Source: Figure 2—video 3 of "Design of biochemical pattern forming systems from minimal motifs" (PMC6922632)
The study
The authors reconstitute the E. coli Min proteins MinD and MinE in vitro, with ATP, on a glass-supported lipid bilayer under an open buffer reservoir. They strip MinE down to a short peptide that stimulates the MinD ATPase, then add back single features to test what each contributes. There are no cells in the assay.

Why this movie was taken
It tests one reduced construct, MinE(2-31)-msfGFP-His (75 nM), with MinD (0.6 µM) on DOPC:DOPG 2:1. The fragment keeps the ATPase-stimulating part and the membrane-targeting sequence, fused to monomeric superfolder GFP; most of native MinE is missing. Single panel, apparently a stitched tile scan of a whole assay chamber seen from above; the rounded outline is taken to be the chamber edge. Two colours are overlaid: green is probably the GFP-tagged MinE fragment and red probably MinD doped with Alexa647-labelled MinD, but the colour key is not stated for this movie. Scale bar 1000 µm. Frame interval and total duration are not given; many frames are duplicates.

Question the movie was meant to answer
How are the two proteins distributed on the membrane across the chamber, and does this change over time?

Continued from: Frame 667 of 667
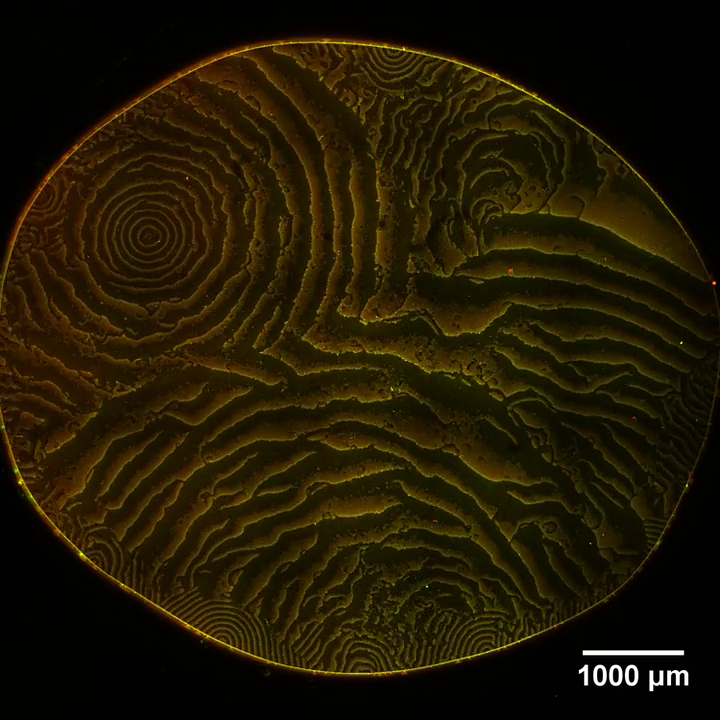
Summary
MinD with ATP binds the bilayer and recruits more MinD; the MinE fragment stimulates hydrolysis and MinD leaves (known from other work). Here that minimal cycle produces travelling waves throughout. Times are frame numbers, because the interval is not given.

At frame 1, MinD and the fragment share broad bands with small holes and fine spirals near the lower edge. By frames 9–37 the bands travel at about 15 µm per frame, with a diffuse leading border and a sharp, fragment-rich trailing border, while holes widen, merge and refill as rings. By frame 121 short waves replace most broad bands above, while long trains form below. By frames 205–373 competing sources organise large domains, meeting at ragged seams without evident crossing, probably through mutual annihilation. Four fine sources converge on waves about 60 µm apart every 5–6 frames. The upper-right rings reach nearly 1000 µm radius by frame 457. Around then a broad band forms where thin waves fail beside the lower-right domain, and its train travels up the chamber. With a new source's crescent it erases the upper-right core by about frame 640. The upper-left source persists, entering and leaving the fine mode, while new edge sources appear.

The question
The movie answers this clearly for overall pattern and change, and partly for each protein. MinD and the fragment are distributed together in moving bands, spirals and target rings separated by depleted membrane. Both probable signals peak at the trailing rim, the fragment most in proportion. Spacing ranges from about 60 µm, twice the roughly 30 µm lower limit reported for native MinE under other conditions (PMC5473585), to several hundred micrometres in one chamber. Frames 1–37 show travel and hole-driven release; 205 and 457 show large domains; 667 shows the upper-right source lost. So this fragment, lacking native MinE's dimerisation domain, supports self-organisation here. Unconfirmed colours, unknown timing and no control construct in this movie leave open protein ratios, absolute speed and period, and which feature is required.

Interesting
1. Fine and broad waves coexist and replace each other (frames 373–667). Fine waves repeat every 5–6 frames and move about 10 µm per frame; the broad bands below the upper-right domain repeat every 15–20 and move faster, about 13–15. The cycle may have alternative modes, or local protein supply or membrane state may differ. The two regimes are certain; the cause is not. Gently mixing the reservoir and varying the MinE:MinD ratio would help separate these.

2. MinD release starts at discrete holes inside covered membrane, and some become wave sources (frames 1–37). In the companion movie of the same construct with more MinD and less fragment, holes also open in uniform coverage and refill as rings and spirals. Membrane defects or chance local fragment excess could trigger them. I am confident of the holes, unsure of the trigger. Tracking fluorescent lipid and repeating runs on the same bilayer would show whether sites recur.

3. A fast, regular source is erased by slower waves (frames 541–667). Its core keeps its 6-frame rhythm almost to the end, and a fine source at the lower edge keeps its own, so a chamber-wide slowdown, for example from ATP depletion, is unlikely. Thin waves may carry too little MinD to stop a broad one, or outer membrane may have changed locally. The sequence is clear; causation is only plausible. Calibrated protein densities and locally perturbing a source or its outskirts would test it.

